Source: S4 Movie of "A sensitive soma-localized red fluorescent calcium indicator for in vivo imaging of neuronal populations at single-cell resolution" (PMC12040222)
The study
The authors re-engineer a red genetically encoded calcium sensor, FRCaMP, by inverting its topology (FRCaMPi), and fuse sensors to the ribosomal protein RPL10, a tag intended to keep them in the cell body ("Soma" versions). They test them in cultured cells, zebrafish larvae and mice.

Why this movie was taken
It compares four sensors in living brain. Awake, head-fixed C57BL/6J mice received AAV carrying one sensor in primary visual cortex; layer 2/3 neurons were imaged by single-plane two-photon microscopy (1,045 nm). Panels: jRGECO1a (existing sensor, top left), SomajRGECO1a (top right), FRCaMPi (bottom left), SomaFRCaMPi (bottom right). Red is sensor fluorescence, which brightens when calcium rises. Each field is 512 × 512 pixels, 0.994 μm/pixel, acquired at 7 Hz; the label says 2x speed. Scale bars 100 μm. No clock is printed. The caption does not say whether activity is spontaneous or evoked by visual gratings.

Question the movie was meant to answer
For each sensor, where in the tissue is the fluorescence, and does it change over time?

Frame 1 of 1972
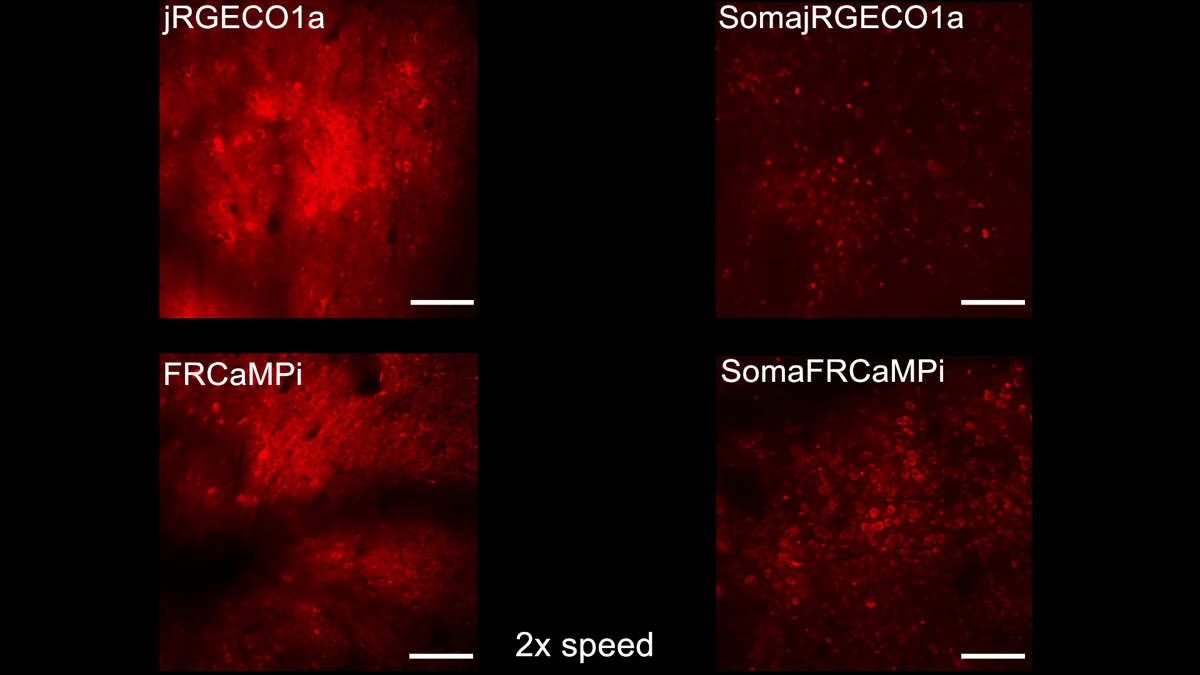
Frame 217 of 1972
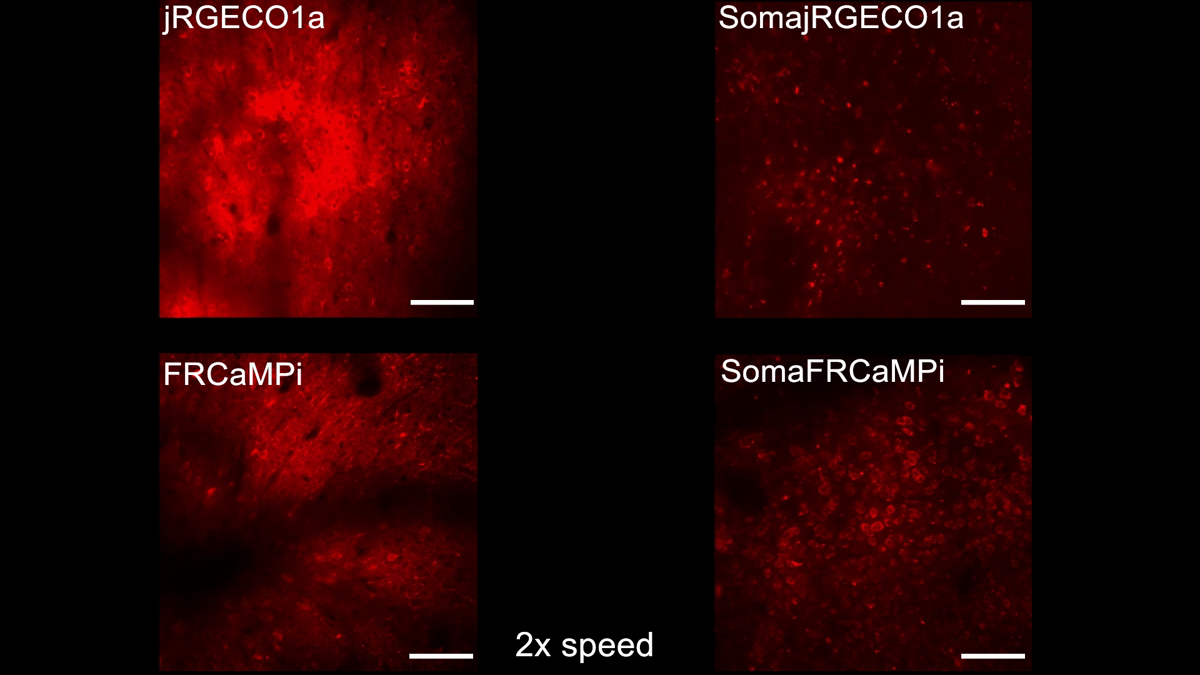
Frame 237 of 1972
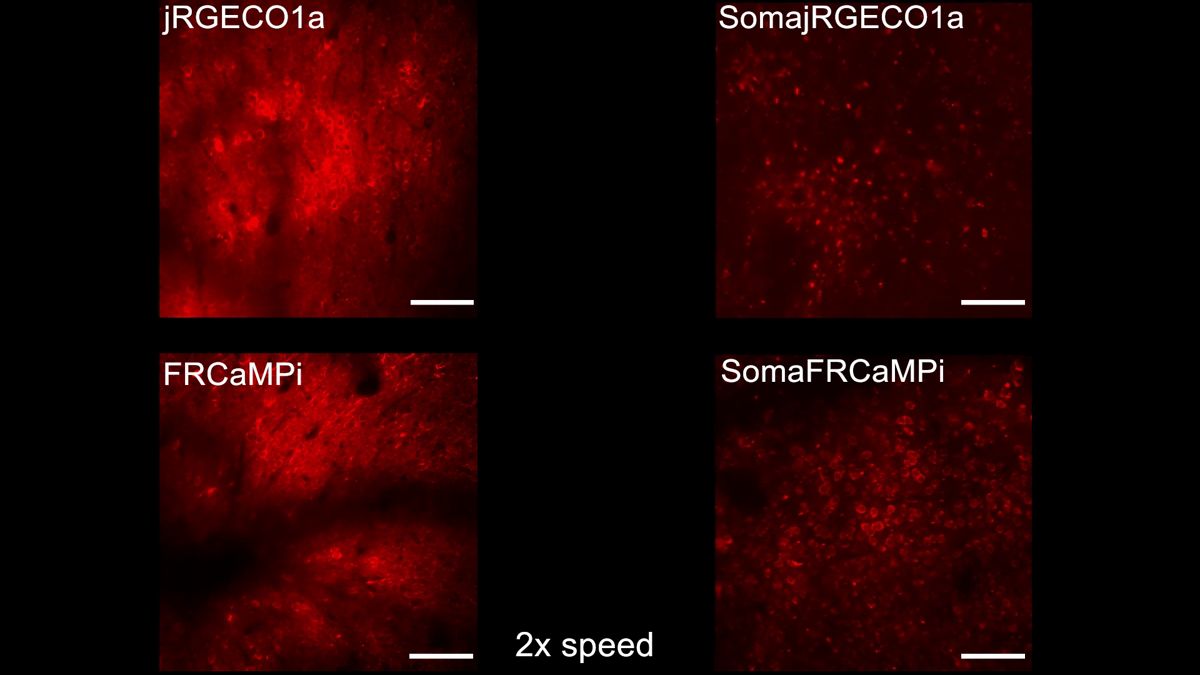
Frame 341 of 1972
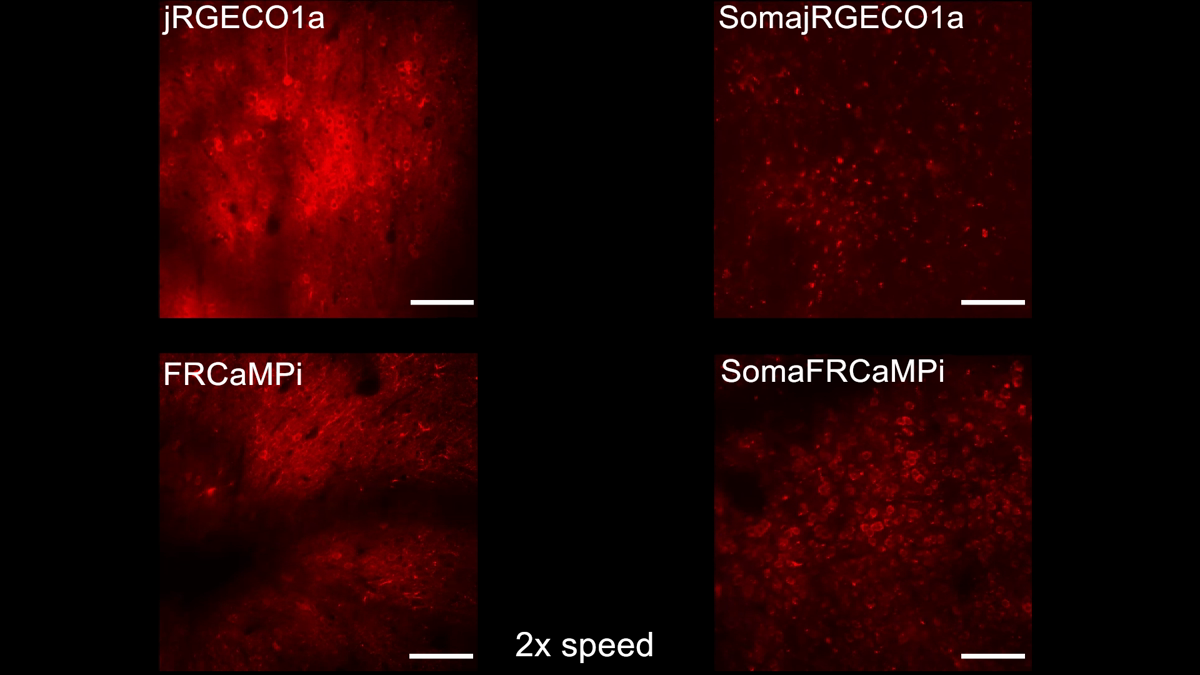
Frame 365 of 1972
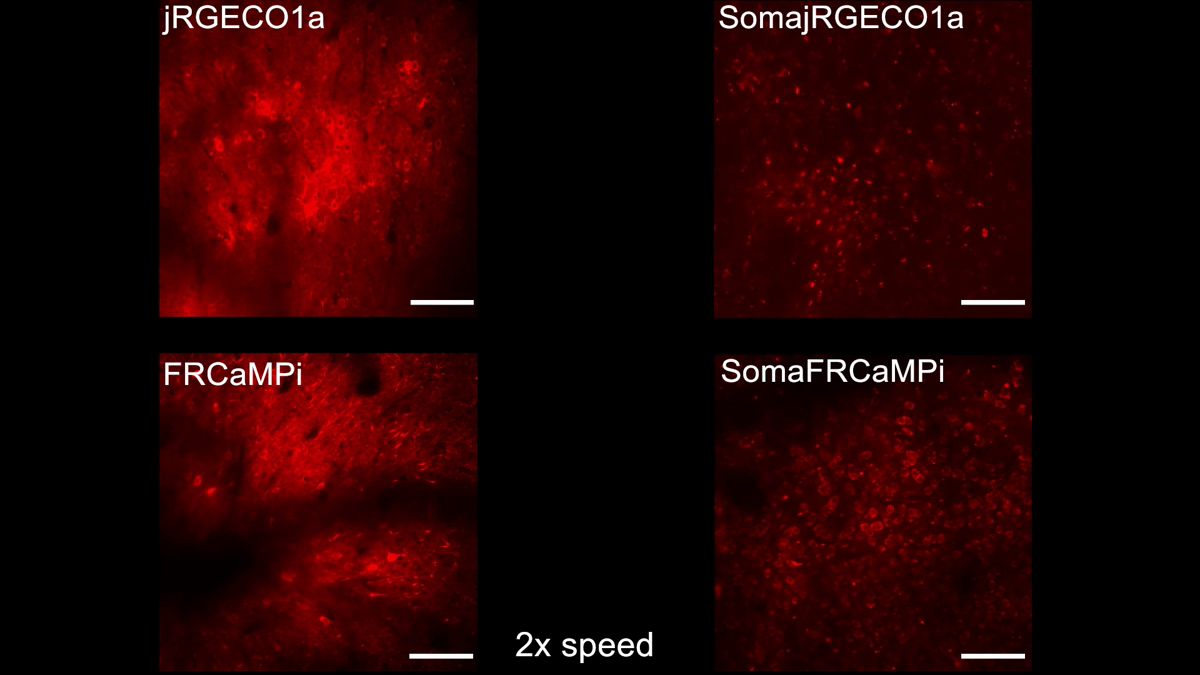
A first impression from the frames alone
The RPL10 fusion of jRGECO1a gives compact, almost unchanging spots, while the same tag on FRCaMPi gives ringed, responsive somata. Both fusions leave the neuropil dark. SomajRGECO1a, however, sits in small compact spots that keep nearly the same pattern and brightness from the first to the last frame, whereas SomaFRCaMPi marks rings around dark nuclei that flare. The same tag therefore does not give the same cellular pattern on two sensors. My inference is that part of the SomajRGECO1a pool is trapped in aggregates or lysosome-like compartments, or that its calcium response is masked by a bright, insensitive pool. Low expression, another imaging depth, a quiet animal or compression of a dim field could also explain it.

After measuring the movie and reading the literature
One tagged calcium sensor gives mostly static spots
In one field of mouse visual cortex per sensor, the same cell-body tag gives ringed, flickering neurons on one red calcium sensor (SomaFRCaMPi) but mostly unringed, nearly unresponsive spots on another (SomajRGECO1a), as the source paper already reports.

Nothing in this movie can identify what the spots are made of: that needs nuclear, LAMP1 and RPL10 staining, which is not available. What can be tested is whether the two tagged sensors look and behave differently, and they do, in one field each.

The tag is a ribosomal protein meant to keep a calcium sensor in the cell body. A working version should show bright cytoplasm around a dark nucleus, brightening when the cell fires. SomaFRCaMPi does so: 34 rimmed dark centres, against 5 for SomajRGECO1a by the same test. Repeated events above 15% occur in 50 of 150 SomaFRCaMPi spots and in 0 of 150 SomajRGECO1a spots, although 7 of those 150 show one event. Both tagged fields are darker around spots than the untagged ones (spot/surround 1.83 and 1.90, against 1.30 and 1.42).

Two parts of the first reader's description are weaker than they look. Spot size differs only modestly once the same detector is used (5.6 against 6.3 um, or 6.3 against 7.9). Pattern stability is high (0.946), but responsive jRGECO1a also scores 0.917. Silence is also limited by compression: injected 20% transients vanished, 50% ones were mostly lost, and doublings survived only milder encoding.

The source paper reports the finding. It describes 'many fluorescent foci with nuclear filling' and no detectable spontaneous dynamics in three mice, shows the spots in Fig 5B, and drops the sensor. Tagging also cost jRGECO1a 7.38-fold brightness in culture, against 2.24-fold for FRCaMPi.

The fusion is not dead everywhere. It responds in cultured neurons, and in the zebrafish movie 10 of 106 spots respond in both windows of shared brightening and none in control windows. The failure is therefore specific to the preparation, for an unknown reason.

For the spots themselves, the authors say nuclear filling. The lysosome idea has precedent: untagged jRGECO1a forms LAMP-1-positive, poorly responding punctae in V1. Weak expression also has precedent: ribosome-tagged jGCaMP8s appeared only as static spots at two weeks, although these mice were imaged after six. My first thought, that spot width matches nuclear width, does not survive the control, since fine spots in every panel are that wide.

The observation is real and published; the trapped-pool interpretation is plausible but untested.

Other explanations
Rivals overlap, so probabilities are not exclusive.
1. Weak or slow expression leaving static spots (0.3). For: Ribo-jGCaMP8s two weeks after injection was 'only visible as static spots' and recovered by six weeks. Against timing alone: imaging here was after six weeks, titre 1.09e13 against 1.56e13 vg/mL. Slower maturation is untested.
2. Compression or display hides transients (0.25 as contributor, under 0.1 as whole cause). For: a check. Against: the authors detected none in their recordings; it does not by itself explain missing rims at similar display brightness (median 61 and 63).
3. Quiet animal (0.05). Against: n = 3 mice; would not remove rims.
4. Depth or focus (0.05). For: one field in the movie. Against: Fig 5B legend cites 14 fields from 5 mice.
5. Tag abolishes response everywhere (under 0.05). Against: 1.08 dF/F per action potential in culture; 10 of 106 fish spots.
6. Endogenous autofluorescence as part of the spots (0.1): untestable without an uninjected control.

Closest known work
Nearest: PMC12040222 (source, opened) reports the same observation; PMC11838422 (preprint, opened at the passage) has the same sentence. Nothing in the observation is left as new; only counts from the movie and the compression limit are added.
PMC4846379 (Dana 2016, opened): untagged jRGECO1a punctae co-localise with LAMP-1 in V1; in vivo 90% higher baseline and 20% lower peak dF/F than surrounding soma. No RPL10, soma still responsive.
PMC6181368 (opened): Thy1-jRGECO1a mice, lysosomal accumulation, no nuclear filling.
PMC9899252 (Grodem 2023, opened): Ribo-jGCaMP8s as static spots at two weeks, similar to the linker-modified version by six; same kind of tag, green sensor, recovers.

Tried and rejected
Centre-to-rim ratio on soma-scale blobs: found no rings even where rings are visible, so it failed its positive control; replaced by the rimmed-hole test. Focus width equal to nuclear width as evidence for nuclear filling: withdrawn, because the same detector gives 5.6-6.3 um in every panel. Pattern stability as a Soma-to-Soma contrast: weakened by jRGECO1a at 0.917 and by dimming and shift in SomaFRCaMPi. Raw dF/F in SomajRGECO1a: drift and encoder steps. Hidden response in an annulus around foci: 0.04 events per ROI against 2.78, subject to the same compression limit. Silence as proof of no response: rejected. Light leak as the cause of zebrafish brightening: little change outside the tissue, 0.54 to 0.61 grey levels, against a 1.25-fold rise in tissue. Last literature search: nothing relevant.

